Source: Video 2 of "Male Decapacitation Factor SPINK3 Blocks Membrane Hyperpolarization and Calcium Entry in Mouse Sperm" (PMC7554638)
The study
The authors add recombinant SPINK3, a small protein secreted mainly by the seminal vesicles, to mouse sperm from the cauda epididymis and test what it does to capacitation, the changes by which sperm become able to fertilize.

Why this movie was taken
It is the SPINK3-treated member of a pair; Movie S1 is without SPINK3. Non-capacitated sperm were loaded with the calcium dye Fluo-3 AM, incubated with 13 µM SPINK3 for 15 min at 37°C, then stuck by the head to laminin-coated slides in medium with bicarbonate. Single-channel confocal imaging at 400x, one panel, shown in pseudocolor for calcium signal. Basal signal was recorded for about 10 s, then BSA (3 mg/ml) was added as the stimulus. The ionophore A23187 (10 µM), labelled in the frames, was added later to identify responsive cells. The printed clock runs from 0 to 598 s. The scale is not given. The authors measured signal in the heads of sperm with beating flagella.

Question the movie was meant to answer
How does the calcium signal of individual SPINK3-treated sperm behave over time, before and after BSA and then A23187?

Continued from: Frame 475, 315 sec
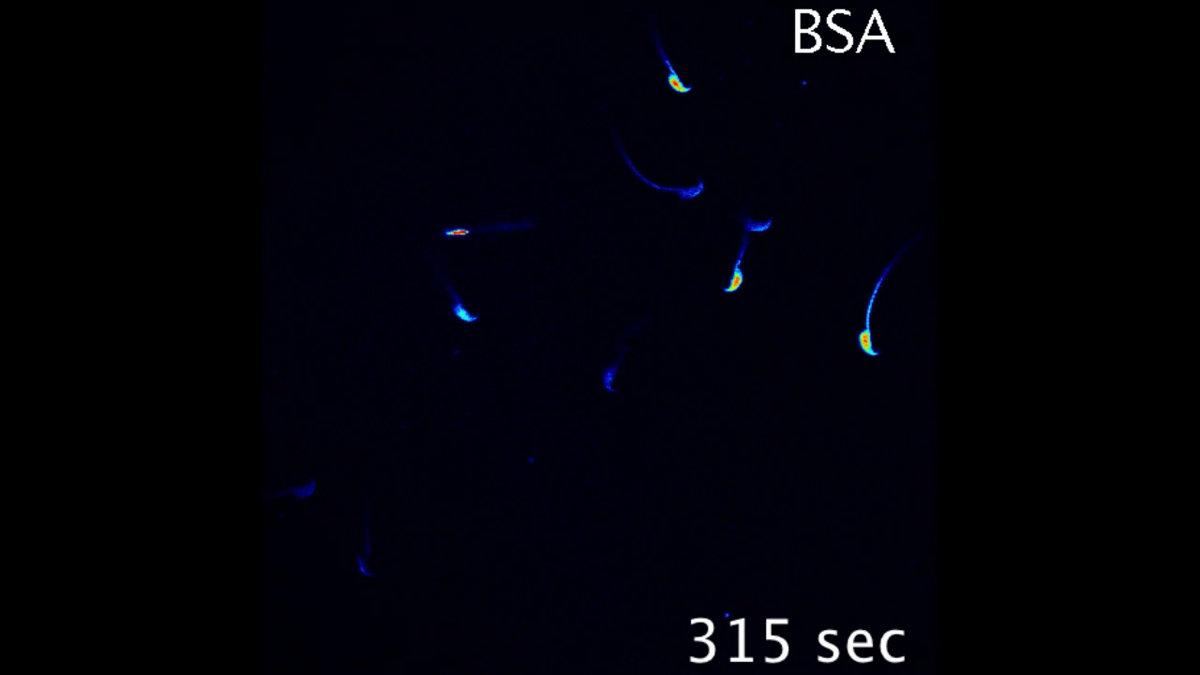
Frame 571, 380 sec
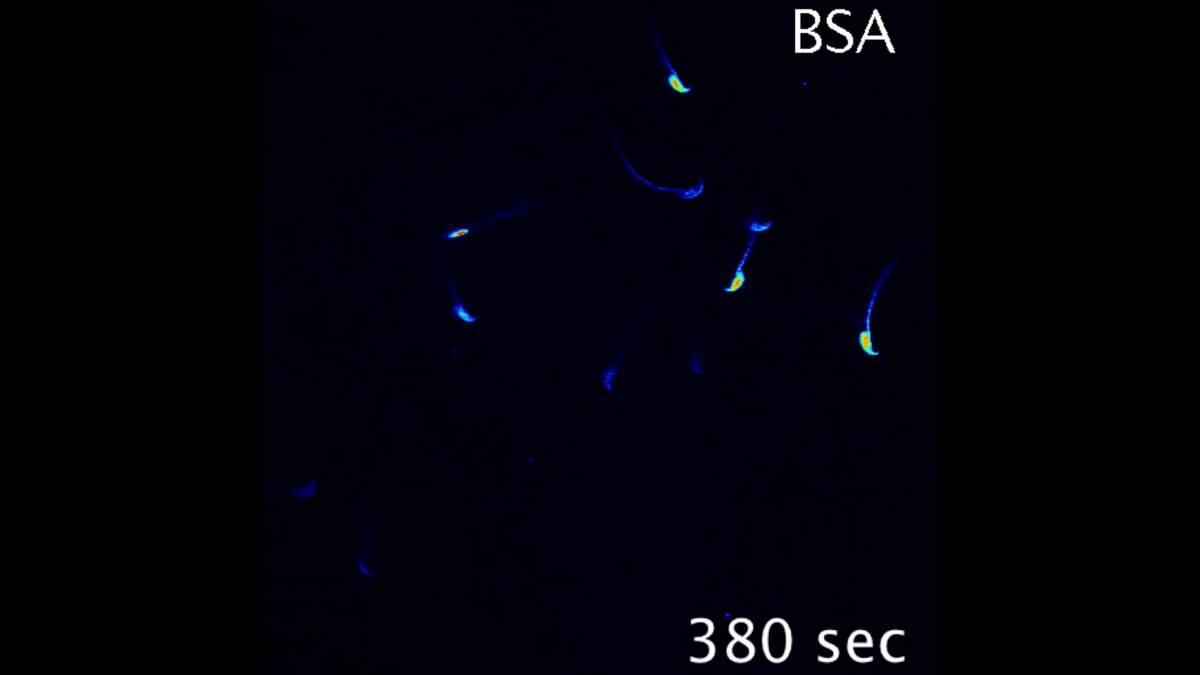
After more than six minutes of albumin, the attached sperm still show no clear new calcium rise. The arched sperm at the edge of the group maintains its raised head Fluo-3 signal, now about two minutes after its main climb. Its distal flagellum fades as the tail swings back while the head stays strong, so that loss is probably tail leaving the focal plane, not calcium falling. The lasting plateau suggests a new balance of entry and export, but cannot separate a late albumin response from failing calcium control. The uppermost strong head and the fairly strong one dim further, so bleaching, dye leak or focus drift is still eroding some signals.

The newcomer's head dips as it pivots and its spindle profile broadens, which fits my earlier edge-on explanation for its strength.

Another weakly labelled sperm enters the plane beside the central weak cell at about 336 s, drifts past it and nearly stops by 369 s. Such slow movement looks like a loose cell settling, perhaps catching on the laminin, rather than swimming. With no in-focus baseline, its appearance is not a calcium response.

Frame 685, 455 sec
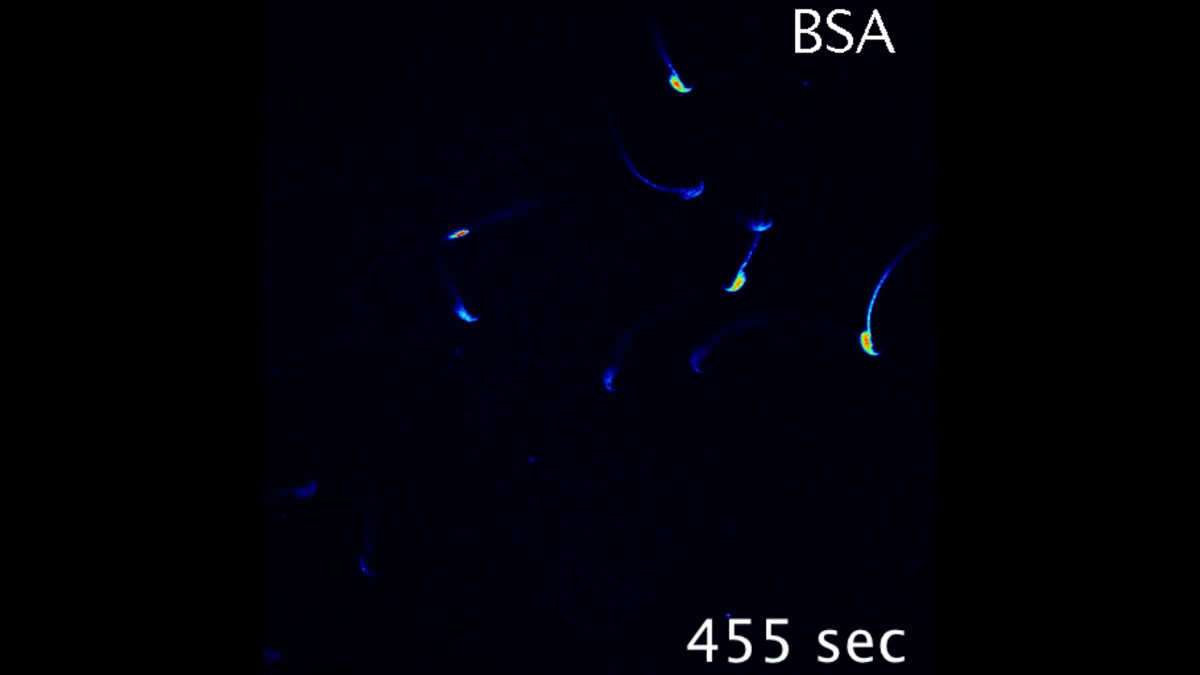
The attached sperm remain in a calcium steady state after more than seven minutes of albumin, with no new head rise. The arched sperm at the edge of the group keeps its raised Fluo-3 signal, so its plateau has now lasted over three minutes. Its flagellum swings outward again and looks longer and stronger, while the head barely changes. That mostly fits the tail returning to the focal plane, though a modest flagellar calcium rise cannot be excluded. It also shows that tail position can vary without much effect on the head signal, further weakening tilt as the source of the earlier climb.

The late-arriving weak sperm has probably caught on the laminin: its head stays in place throughout, and its curved flagellum comes into view by 455 s without a clear head rise. The newcomer's head narrows and regains its strong signal, again consistent with edge-on viewing. A23187 has not yet been labelled, so the quiet cells' ability to respond remains untested.

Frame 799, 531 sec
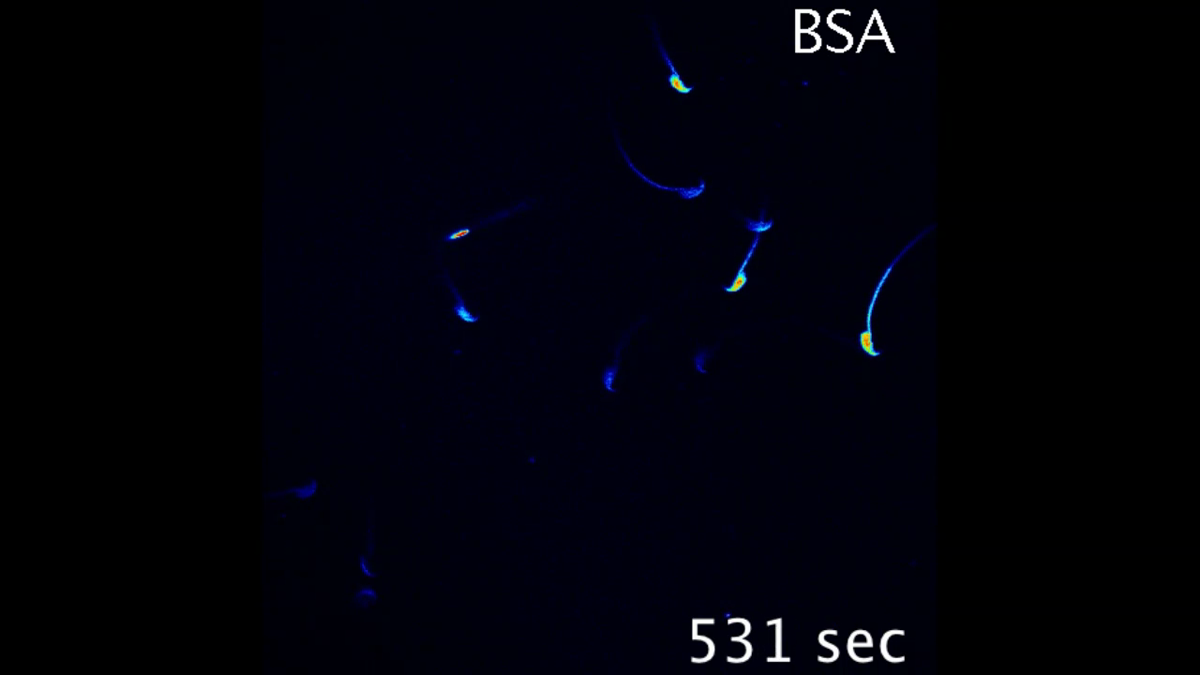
The attached SPINK3-treated sperm remain in a calcium steady state after more than eight and a half minutes of albumin. The arched sperm at the edge of the group has now held its raised head Fluo-3 signal for nearly five minutes, so calcium entry and export, or dye saturation, must be keeping it level. The two original strong heads and the weak heads show no lasting change. Prolonged albumin has not visibly opened calcium entry in the quiet cells, which fits SPINK3 restraint but equally fits cells unable to respond.

The late-arriving weak sperm's flagellum repeatedly fades and returns while its head stays in place, so it is probably crossing the focal plane by slow beating or drift. Its slightly fainter head at 531 s is probably tilt. A loose, faint cell drifts toward the lowest weak sperm and slows beside it, moving more like settling than swimming. A23187 is still not labelled.

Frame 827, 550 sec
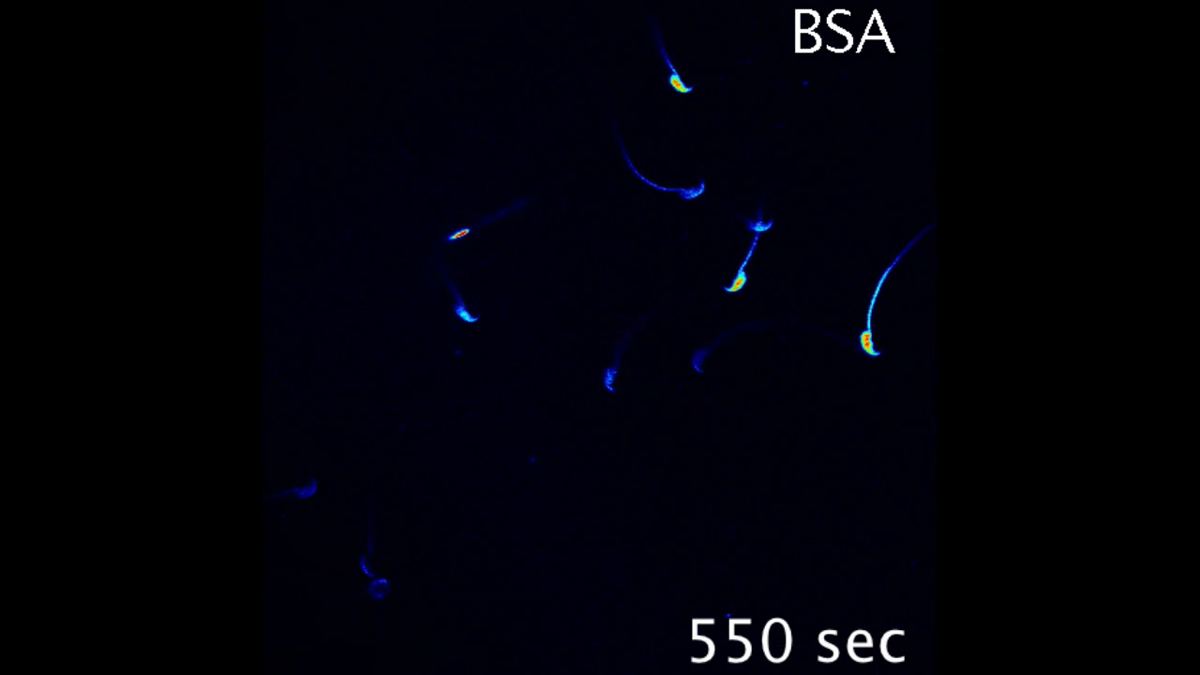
The attached SPINK3-treated sperm stay in their calcium steady state about nine minutes after BSA. The two original strong heads, the arched sperm with its raised plateau and the weak heads each hold their Fluo-3 level within flicker, and no flagellum brightens ahead of its head. This now makes a stable baseline for A23187, which is still not labelled, but cannot tell restraint by SPINK3 from inability to respond.

The late-arriving weak sperm's long curved flagellum comes back into view from about 540 s while its head stays weak and nearly fixed. A calcium rise isn't needed; the tail has probably drifted or bent slowly back into the focal plane.

The loose, faint body beside the lowest weak sperm creeps closer and changes from a crescent to a ring with no visible tail. It may not be an ordinary sperm: a coiled-tail sperm, a shed droplet or a round cell could all look like this, and its change is probably rotation or settling rather than signalling.

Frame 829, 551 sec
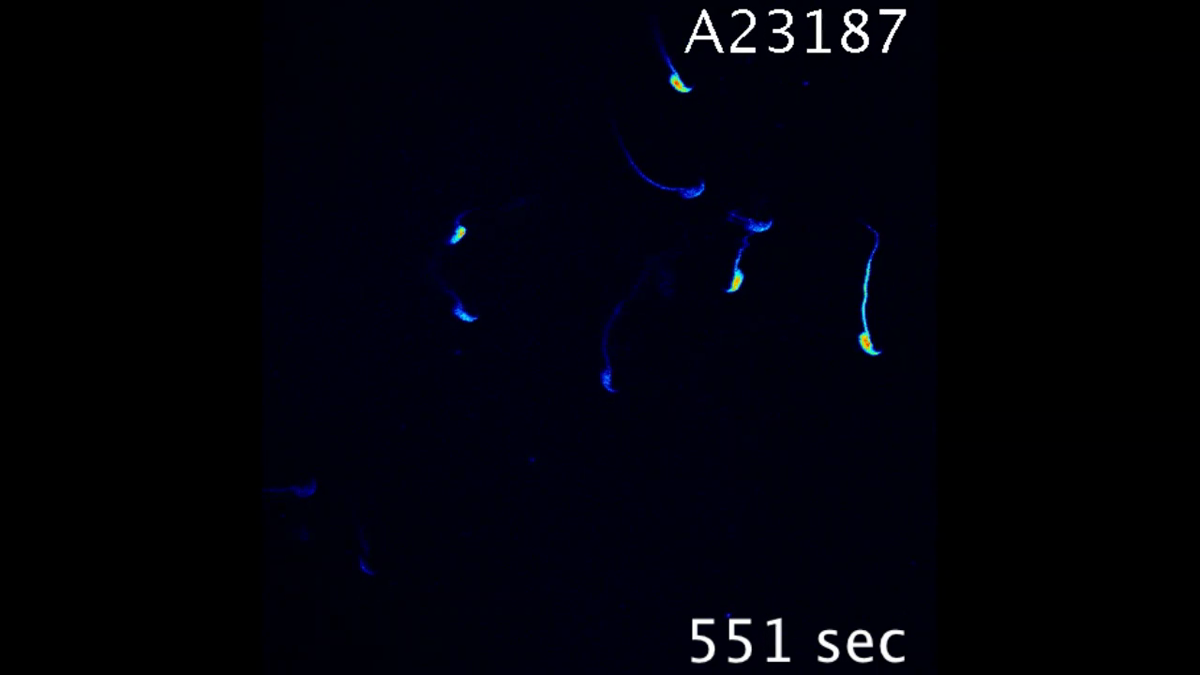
A23187 has just reached the sperm, and again the first response is mechanical. Within about 1 s several flagella swing or kink, most toward the same side, while most heads stay anchored. The arched sperm's tail is swept across and bends sharply near its tip, as a passive tail would in flow from the addition, so this is not evidence of beating.

The flow also tests attachment. The late-arriving weak sperm disappears from its place, as does the loose ring-shaped body, so I overstated that sperm's attachment: any hold on the laminin was weak. The newcomer stays, but its spindle turns into a shorter, broader head with a weaker signal, which supports the edge-on explanation for its earlier strength.

No attached head shows a Fluo-3 rise yet; the strong, raised and weak heads stay near their levels. The ionophore probably needs longer to mix and enter membranes, so the quiet cells' ability to respond remains untested.

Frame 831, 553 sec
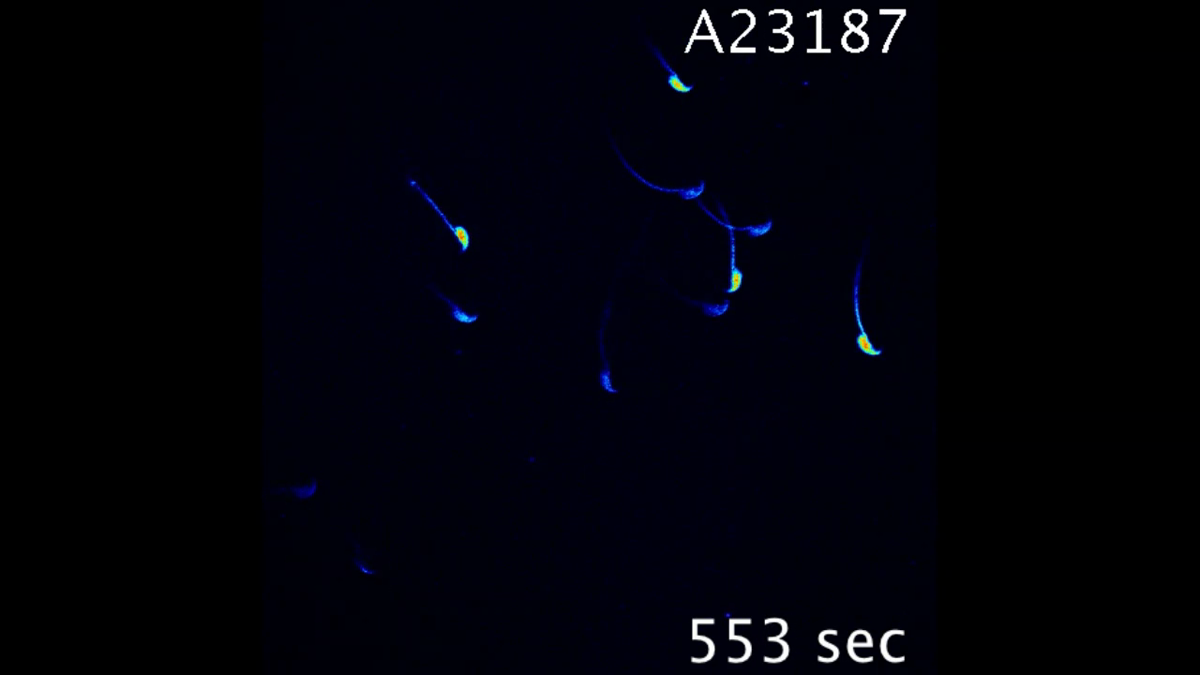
The sperm are recovering mechanically from the A23187 addition, with no ionophore calcium response yet. Within about 2 s, the arched sperm's kinked tail returns to a smooth curve and the arched weak cell beside the strong one regains its bend, while their heads stay anchored. This looks like passive recoil as flow weakens. The strong, raised and weak heads keep roughly their earlier Fluo-3 levels, so the ionophore has probably not yet carried enough calcium inward to register.

The newcomer swings its straight tail into focus and shows a fuller, more hooked head whose peak signal is lower than the spindle's but still strong. Edge-on viewing therefore explains part of its earlier strength but not all; high calcium or heavy dye loading probably contributes, though an early ionophore effect cannot be excluded.

A weak sperm appears just below the strong cell, about two to three head lengths from where the late arrival had rested. It is probably that cell, swept there by the flow, which fits a weak hold on the laminin, or else another cell carried in. Its appearance is not a calcium rise.

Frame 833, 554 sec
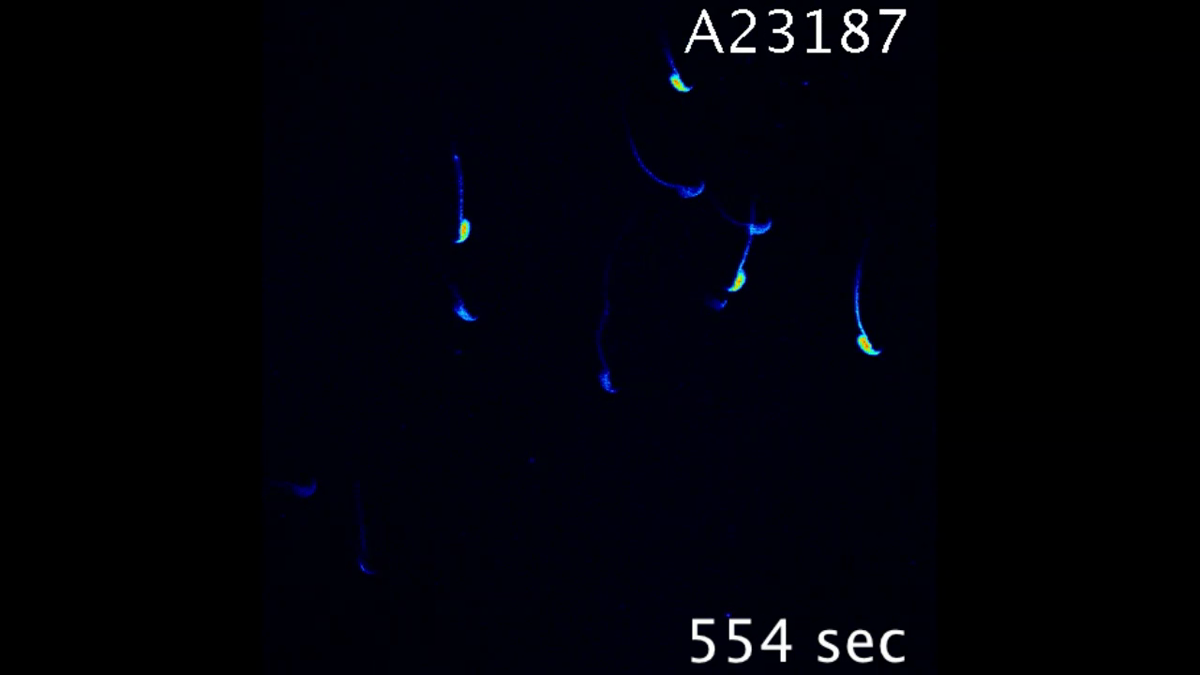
The sperm are still being moved by the A23187 addition, and calcium has not visibly responded. Within about 1 s, several separate flagella, including those of the uppermost strong cell, the newcomer and the strong cell beside the arched weak one, swing toward the same side. That shared direction points to lingering or reversing flow, so my "recovering" at 553 s was premature, although the arched sperm with the raised plateau now stays still.

The newcomer's hook flips to the opposite side as its tail swings, so the head has probably rolled about its long axis on a small, flexible attachment. Its Fluo-3 signal stays strong in both broad views, which adds to the case for high calcium or heavy dye loading over edge-on viewing alone.

The weak sperm below the strong cell shrinks to a faint fragment at nearly the same place, probably tilting out of focus. The lowest weak sperm's tail comes into view without its head brightening, so this isn't yet an ionophore response.

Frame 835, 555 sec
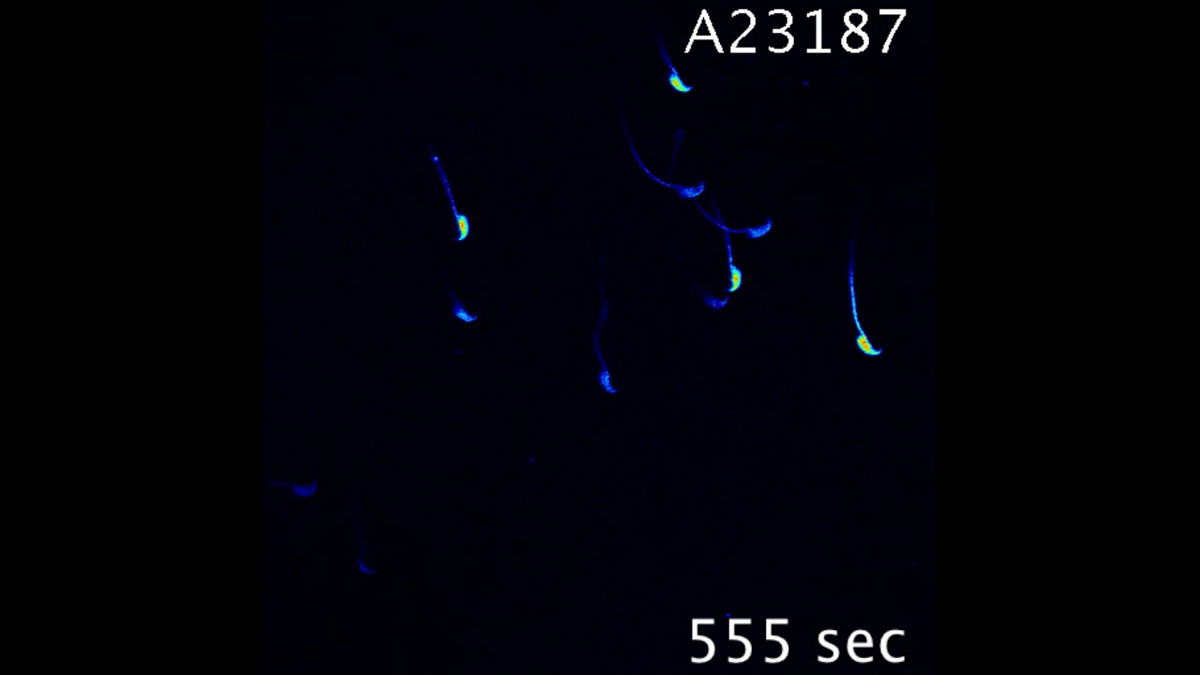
The sperm are still being pushed by the A23187 addition, with no ionophore calcium response yet. Within about 1 s, the tails of the newcomer, the strong cell beside the arched weak one and the uppermost strong cell swing further in the direction they took at 554 s, and the arched sperm with the raised plateau, still then, now bends slightly that way too. This shared motion fits flow better than independent beating. The weak heads stay near their earlier Fluo-3 levels, so the ionophore has probably not yet carried in enough calcium to register. The two original strong heads have dipped by about a tenth on the display scale since the addition; heads in the untreated companion movie dip after A23187 too, so a focus or fluid disturbance is likelier than calcium export.

The newcomer's proximal tail pivots as a nearly straight rod, and a small bead keeps its distance from the head. The bead therefore seems fixed to the flagellum, perhaps a cytoplasmic droplet at the end of the stiff midpiece.

The weak sperm below the strong cell regains a hooked head in the same place, which supports tilt and some attachment. A faint body with a thin tail beside the central arched sperm is probably a loose, out-of-focus cell brought in by the flow.

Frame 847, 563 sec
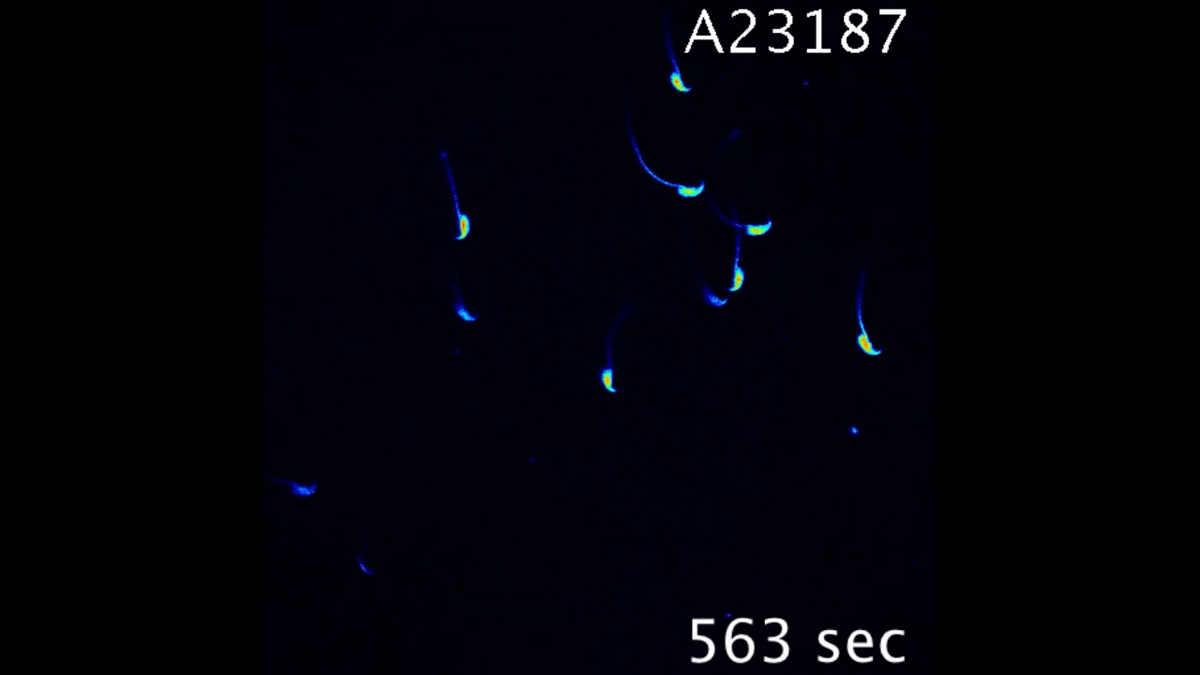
A23187 is now driving calcium into the attached sperm, giving the first clear response shared by several cells. The central arched sperm, the arched weak cell beside the strong one and the central weak sperm go from weak to strong head Fluo-3 signal, with most of the rise between 556 and 560 s. The central weak sperm levels off by about 559 s, while the two arched cells are still climbing more slowly at 563 s. Their heads stay anchored and brighten together while their tails behave differently: one strengthens and two fade or shift focus. Tilt therefore cannot explain the shared rise.

These three cells held usable dye with room to rise. For the central arched and central weak sperm, that means their nine-minute silence was not a detection failure; for the arched cell beside the strong one, it means its early transient was far below what its dye could report. That strengthens the case for SPINK3 restraint, but the ionophore bypasses CatSper, so it does not show that their channels or motility were intact.

The strong heads, including the raised-plateau sperm, change little, perhaps because calcium or dye is near its ceiling. The far-side weak sperm roughly doubles from a very low signal and the one below the strong cell rises modestly; the lowest weak sperm barely changes, perhaps through poor loading or focus.

